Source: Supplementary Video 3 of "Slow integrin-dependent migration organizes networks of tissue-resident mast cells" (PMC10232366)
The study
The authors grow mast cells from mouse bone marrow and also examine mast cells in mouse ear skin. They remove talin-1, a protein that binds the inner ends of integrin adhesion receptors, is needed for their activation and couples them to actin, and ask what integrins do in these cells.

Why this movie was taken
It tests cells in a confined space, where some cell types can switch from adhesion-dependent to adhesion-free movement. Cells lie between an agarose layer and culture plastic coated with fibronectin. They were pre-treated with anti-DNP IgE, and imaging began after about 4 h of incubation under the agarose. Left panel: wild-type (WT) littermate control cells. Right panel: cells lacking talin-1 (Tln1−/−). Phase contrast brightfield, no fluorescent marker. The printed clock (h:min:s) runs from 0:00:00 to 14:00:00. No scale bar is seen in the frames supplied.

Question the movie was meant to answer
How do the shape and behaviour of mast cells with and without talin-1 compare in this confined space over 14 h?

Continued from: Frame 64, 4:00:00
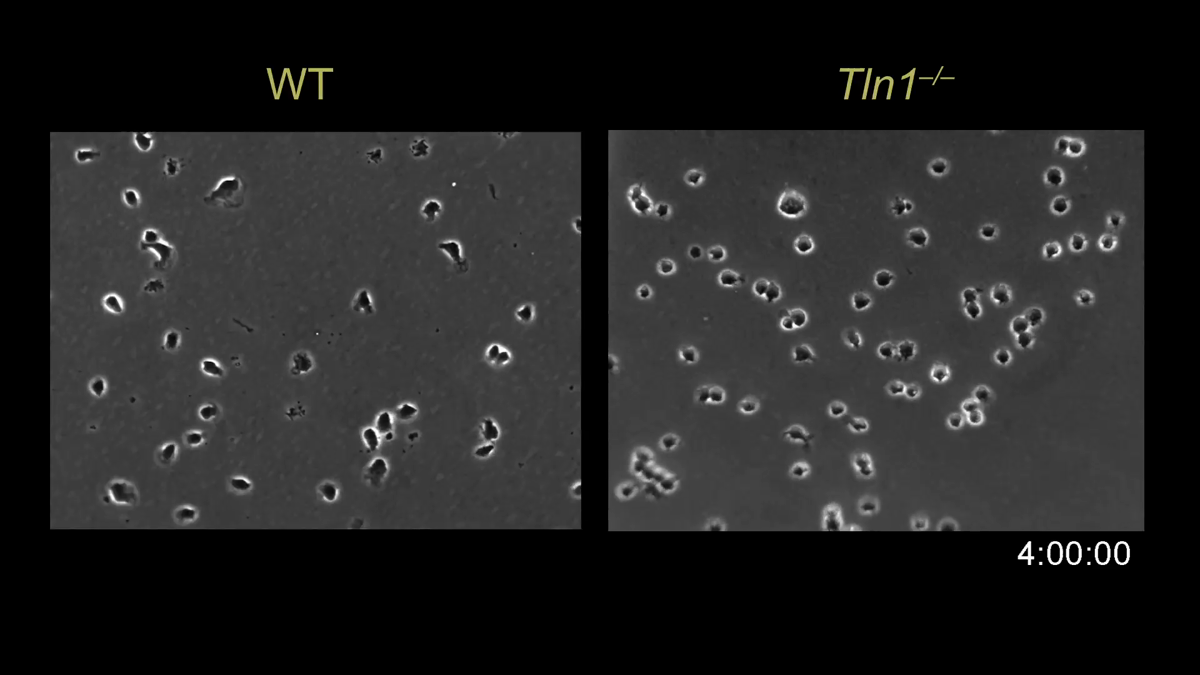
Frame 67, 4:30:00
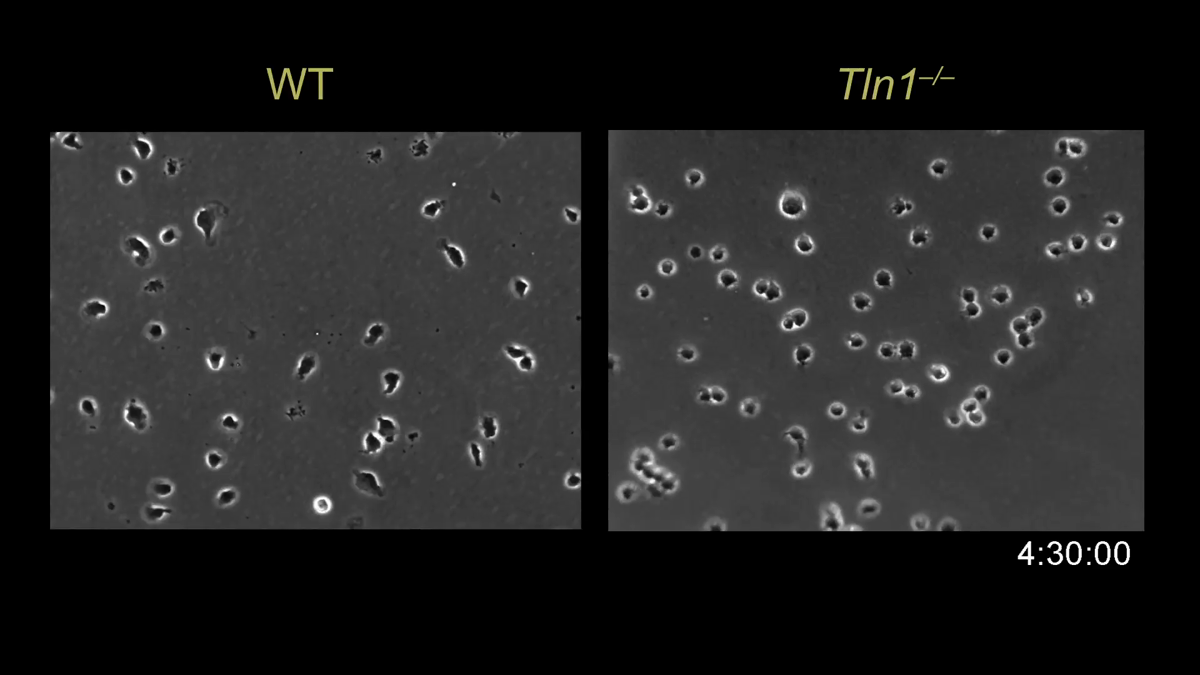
Wild-type cells can re-enter the motile state from a shape I had taken for inactivity. A ragged, spiky cell near the middle, the one that had smoothed into an oval at about 1:10, stays still until 4:10, becomes a wedge by 4:20, then lengthens and shifts. Ragged outlines alone are therefore not evidence of death, correcting my earlier reading, although the ragged cells that stay fixed may still be inactive. Elsewhere a spread cell that had entered from the edge draws in its sheet and crawls about three cell widths, so again travel does not need a broad lamella. The heavily spread cell spreads, stretches and re-spreads with less net gain. One compact cell that had been crawling becomes very bright and round between 4:10 and 4:20 and stays put to 4:30; it may be rounding up for mitosis or may simply have loosened its grip, and early death is also possible.

Talin-1-deficient cells hold position. One re-aims a process toward its neighbour while its body stays put, and another loses a small tail, so even protrusions that change direction still fail to move the body.

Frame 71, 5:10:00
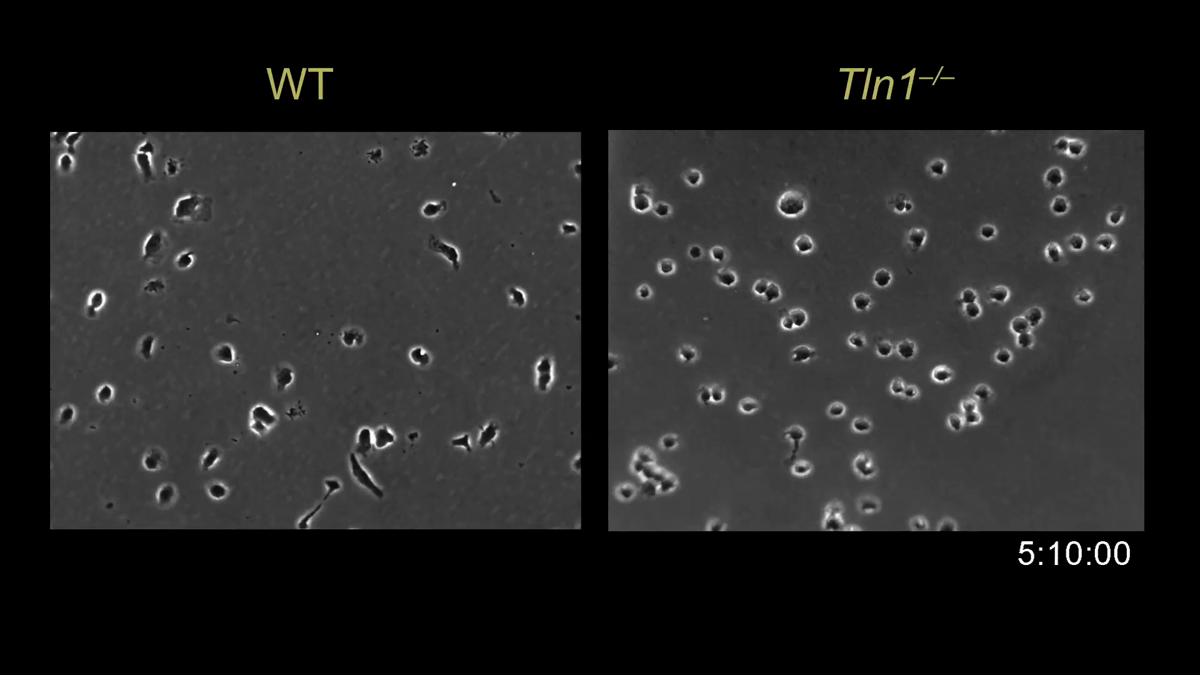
A wild-type cell most likely divides under the agarose. The compact cell that had become very bright and round stays so, without moving, until 5:00; by 5:10 two small dark bodies have replaced it, drawn apart along a thin bridge that narrows midway. Some forty minutes of stationary rounding followed by two bodies on a bridge is what mitosis and cytokinesis look like. A single re-attached, stretched cell is possible, as DNA is unlabelled and the lower body lies at the field edge.

The other wild-type cells show how competing grips set direction. The heavily spread cell first retracts along curved edges between retained points, as expected where membrane tension pulls between adhesions. By 5:00 it has stretched into a strand about four round-cell widths long with a lamella growing at its lower end, and within ten minutes it gathers there as a broad sheet. The growing front probably held while tension broke the far anchors. Elsewhere, a large cell appears to meet a compact one, and the pair shifts together, so contact does not always repel. Another cell near the lower edge draws out into a spindle by about 5:00.

Talin-1-deficient cells hold position. One lengthens a thin process toward a neighbour, and another elongates by 4:40, then shortens again. Process extension thus survives without talin-1, but still yields no bodily travel.

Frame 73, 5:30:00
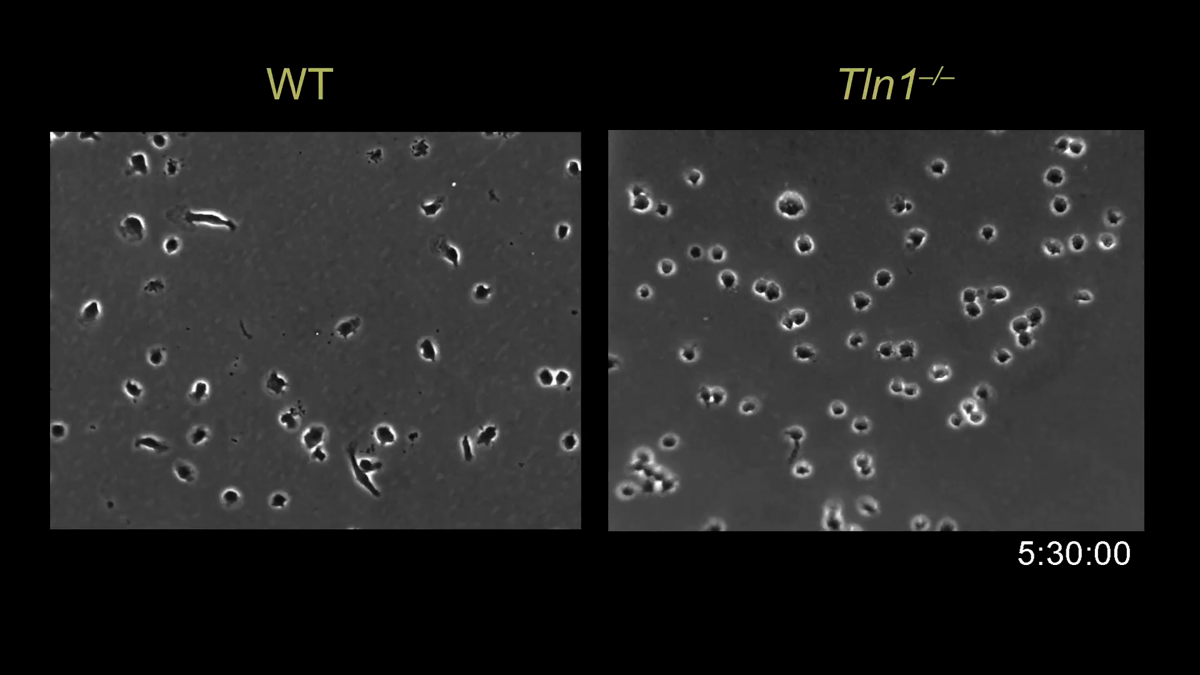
Wild-type cells turn several competing grips into a single axis by losing anchors one at a time. The spread cell near the upper left pulls in its sheet by 5:20 and becomes a three-pointed star with inward-curving edges, the shape expected when cortical tension spans a few adhesions. By 5:30 one arm has gone and the cell is a long spindle, with a thin lamella still growing from one foot. The arm probably released where the integrin–actin linkage was weakest.

The thin bridge is gone within ten minutes, and two compact cells remain about three cell widths apart, which supports division and weakens the single-cell alternative. Each has moved on by 5:30, so the daughters probably regain traction almost at once and use it to part. Nearby, a compact pair appears to split and one partner gains a small new neighbour, perhaps one of the daughters, so contacts stay exchangeable.

Talin-1-deficient cells hold position. One bends its thin process and an oval cell rounds up, but neither travels: shape change still lacks traction.

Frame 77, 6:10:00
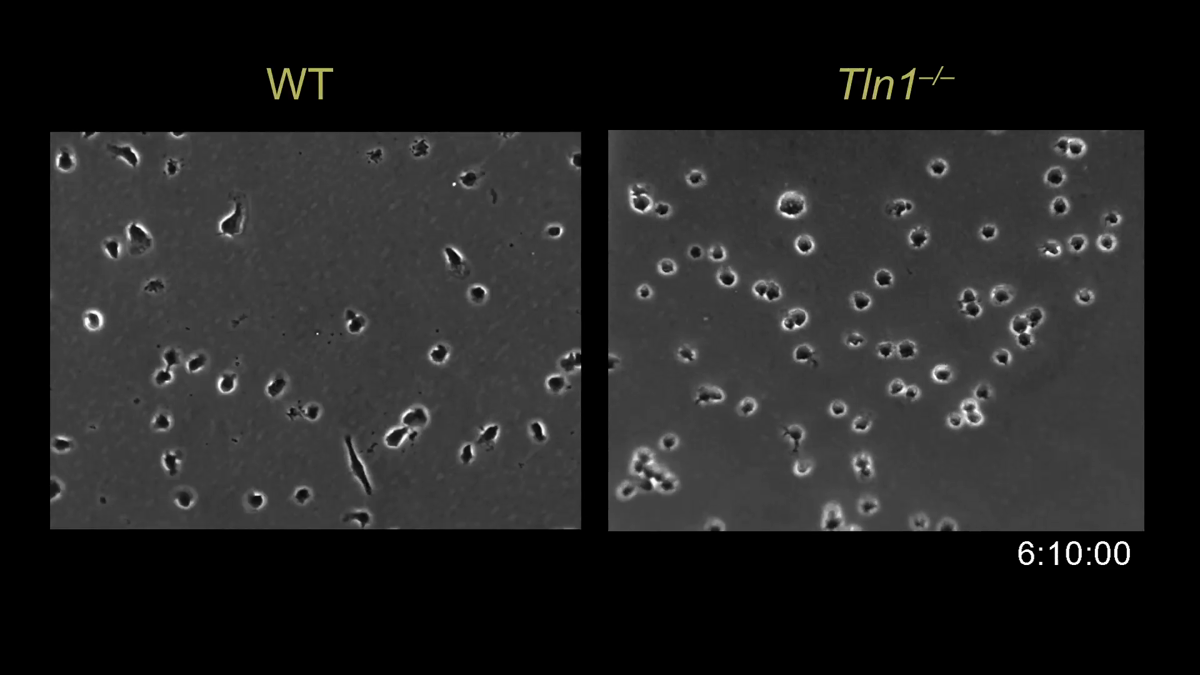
Wild-type cells show two outcomes of pulling between anchored ends. The upper spindle resolves it quickly: by 5:40 it gathers at the foot where its lamella was growing, against a spread neighbour, so the growing end won again. It then crawls away with a lamella ahead, re-spreads by 6:00 and tapers by 6:10. The lower spindle keeps its place and axis for all 40 minutes while other cells touch it and leave. Its two ends probably hold against balanced tension, so strong grip can also stall a cell.

Compact cells keep swapping partners, and one pair ends joined by a narrow neck, probably a contact stretched as the cells part. Near the left edge, a tapered cell draws in its tail and becomes very bright and round, likely by loosening its grip.

Talin-1-deficient cells remain in place. The long process of one thins and bends beside its neighbour, and an elongated cell in a pair rounds up, so shape change still produces no travel.

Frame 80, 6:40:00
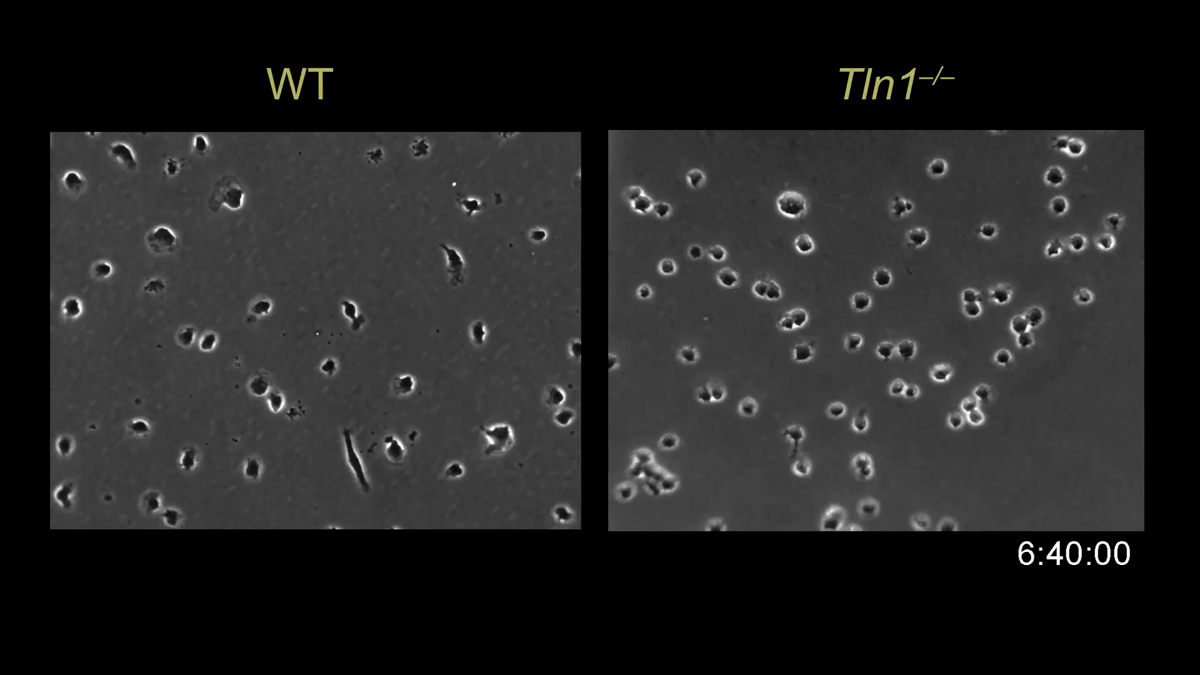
Wild-type cells keep spending their grip on re-aiming rather than travelling. The two spread cells near the upper left each flatten into a sheet around the whole body by 6:20, become crescents by 6:30, and by 6:40 have rebuilt a one-sided lamella, with little net gain. Polarity probably collapses and is reset within one or two frames as actin assembly shifts along the edge. The very bright, round cell near the left edge dims, bends and shifts about a body width, supporting reversible loosening over death. The pair I described as parting at a narrow neck first draws together and appears to separate only by 6:40, so that neck did not mark the final split. The lower spindle still holds its place and axis, as expected if its anchored ends balance. A cell crawls past the small fragment, which then shifts beside it, perhaps pushed or dragged.

Talin-1-deficient cells stay put: one loses a tail, and an elongated profile resolves into two touching round bodies, while the long process persists without moving its cell.

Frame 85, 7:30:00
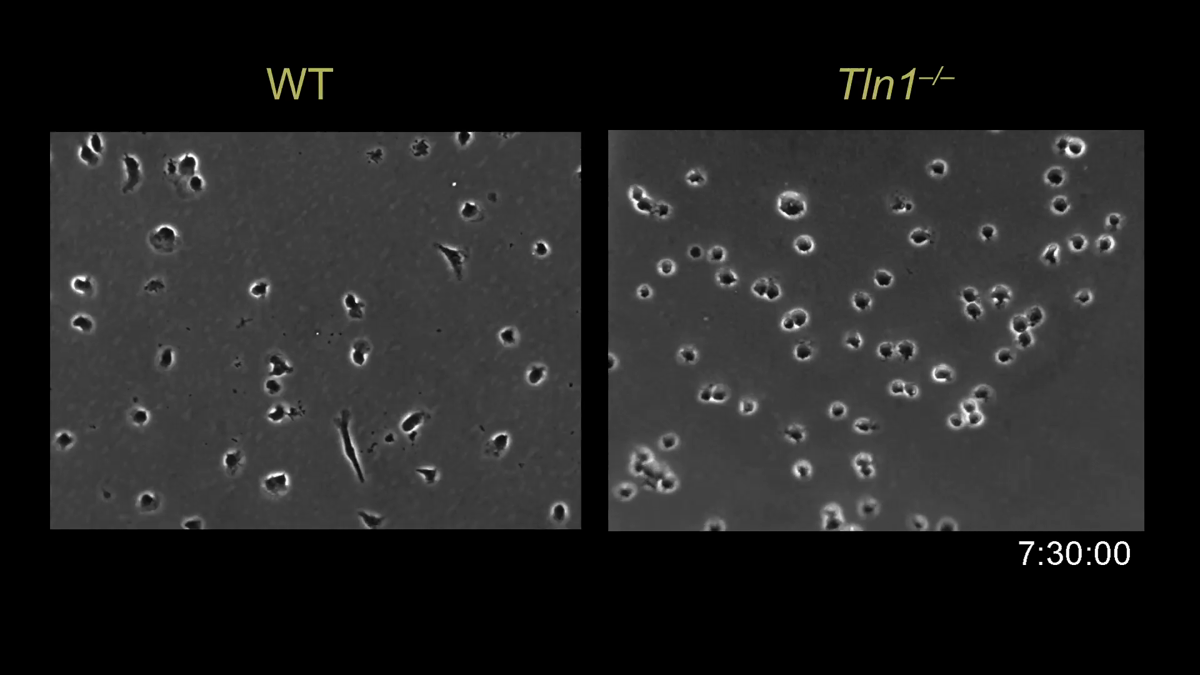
Wild-type cells again let the broader of two grips decide where the body goes. The spread cell near the upper left stretches by 6:50 between a wide lamella and a small forked foot, then by 7:00 is gathered at the lamella side, as expected if tension breaks the weaker anchors first. It stays in that area, meeting a compact cell and a ragged one by 7:30. Its neighbour swings its sheet around several flanks and ends almost where it began, so its adhesion is active but its polarity unstable. The long-stalled lower spindle lengthens slightly at its upper end, suggesting its balanced pull is tilting. The large cell at the lower right resolves into two that part, probably the pair seen forming earlier. Compact cells crawl past the fragment, which stays put and reshapes, suggesting it is attached.

The talin-1-deficient cell with the persistent long process still has it at 6:50, has drawn most of it in by 7:00 and lost it by 7:30, all without moving. Another cell lengthens by 7:30, also in place, so cortical activity still produces no travel.

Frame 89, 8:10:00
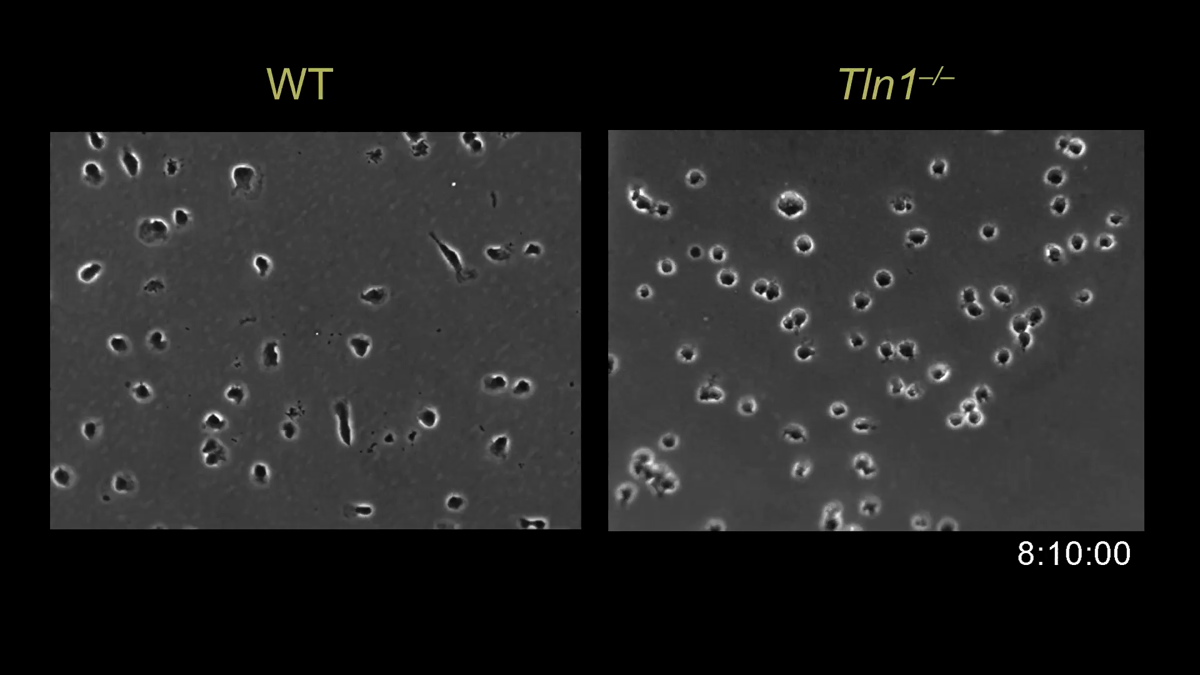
Wild-type cells turn grip into net travel when one front wins and then persists. The spread cell near the upper left stretches past its compact neighbour by 7:40, one end still beside the ragged cell and a lamella growing beyond the neighbour. By 7:50 it has gathered at the lamella end, and by 8:10 it has left both neighbours, over three round-cell widths from its start. The other spread cell swings its sheet around several flanks and barely advances, so adhesion alone does not set direction.

The long-stalled lower spindle shortens by over a third, mainly from its lower end, while its upper end holds. This supports the tilt I inferred, with the lower anchors probably slipping gradually rather than snapping. A tapered cell at the upper right does the reverse, lengthening into a spindle with a small spread foot.

Talin-1-deficient cells keep their positions. The one that had lengthened by 7:30 is compact within ten minutes, so it can still contract, but this again moves it nowhere.

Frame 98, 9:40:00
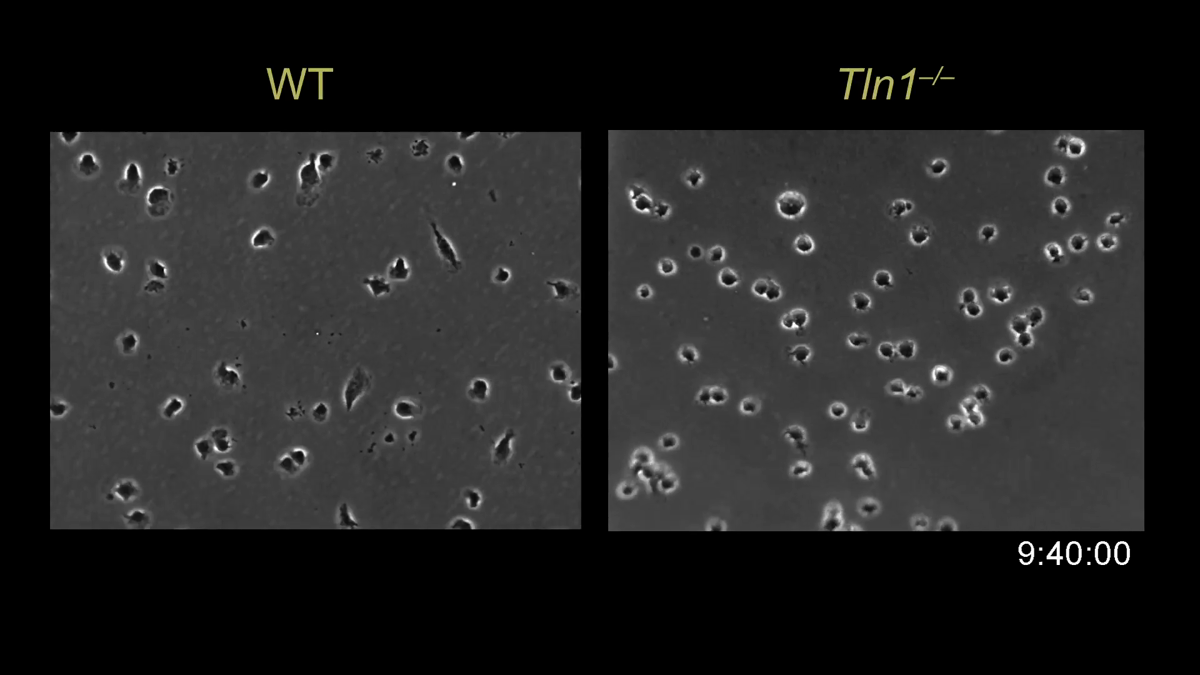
Wild-type cells now break a stall by slow release. The long-stalled lower spindle is shorter and broader by 8:20, when a compact cell reaches its side; that cell overlaps it at 8:30, which accounts for part of its breadth then, and appears to be clear on the other side by 8:40. The spindle is then a wedge with a lamella at its upper end and a tapered tail. By 9:40 it has crept upward by one to two round-cell widths as the tail shortens. This supports gradual slipping of its lower anchors; whether the passing cell helped to loosen them cannot be told. The upper-right spindle limits my broader-grip rule: its wide foot switches to the opposite end by 8:30, yet it stays and loses that sheet by 8:50, so a sheet may form without firm anchorage.

One upper-left spread cell stretches and advances several cell widths toward a compact neighbour; the other keeps re-aiming with little gain. Two central cells meet by 8:50 and still touch or nearly touch at 9:40, so contacts can outlast a brief collision. The small fragment is still extended at 8:50, gathers into a speck as a cell passes beside it at about 9:10, and has not re-extended by 9:40.

Talin-1-deficient cells hold position: one lengthens, and a compact pair resolves into two rounder profiles, without travel.

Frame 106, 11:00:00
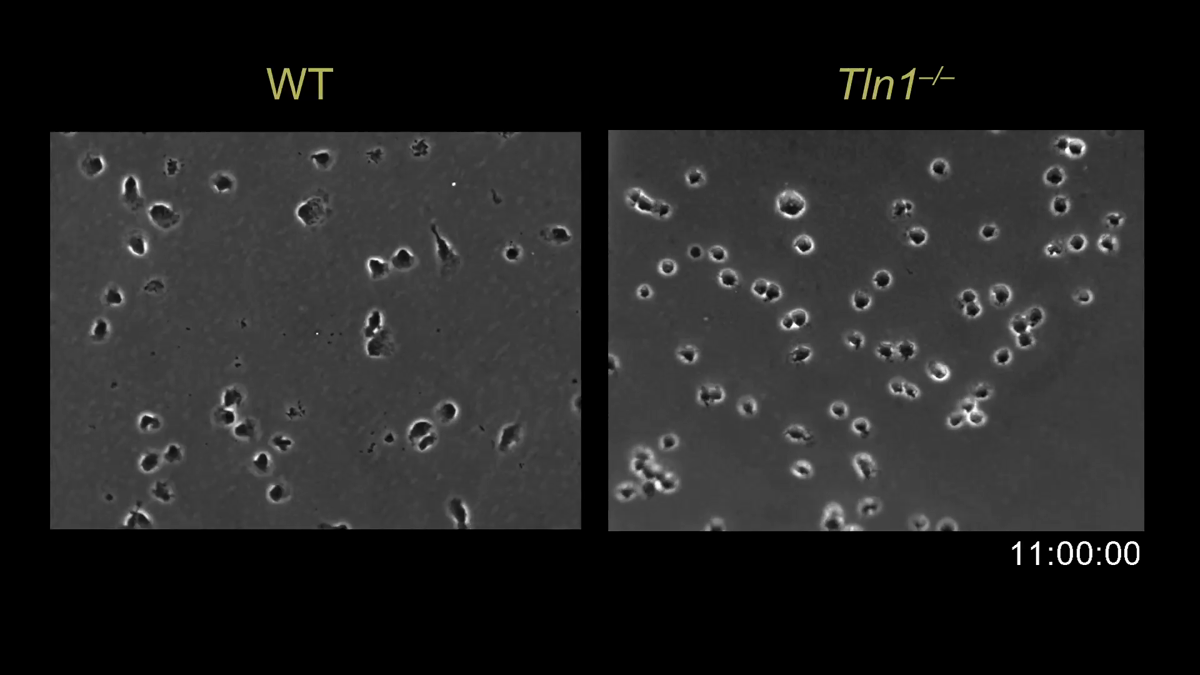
Wild-type cells keep moving once a stall is broken, but they make and lose rear anchors several times on the way. The lower spindle, a wedge with a tapered tail at 10:10, draws that tail in by 10:30, grows a pointed rear again by 10:40, and is blunt by 10:50 as it meets a compact cell; by 11:00 it has a broad lamella about two round-cell widths further up. Repeated loss of weak rear anchors probably lets the body advance, so the stall was reversible. The upper-right spindle repeatedly reshapes yet keeps its place, presumably still anchored. The large spread cell near the top stretches, gathers and re-stretches before flattening around its body, again with little net gain, while a compact cell beside it appears to leave and crawl about five cell widths from 10:20 to 11:00, reaching a new partner. The two central cells I described as holding contact part by 9:50, approach again and separate, but a lower cluster of three stays together while reshaping. The small fragment remains a fixed speck throughout, so its activity has probably run out.

Talin-1-deficient cells keep their positions. One lower cell elongates and clumped cells shift slightly, still without travel.

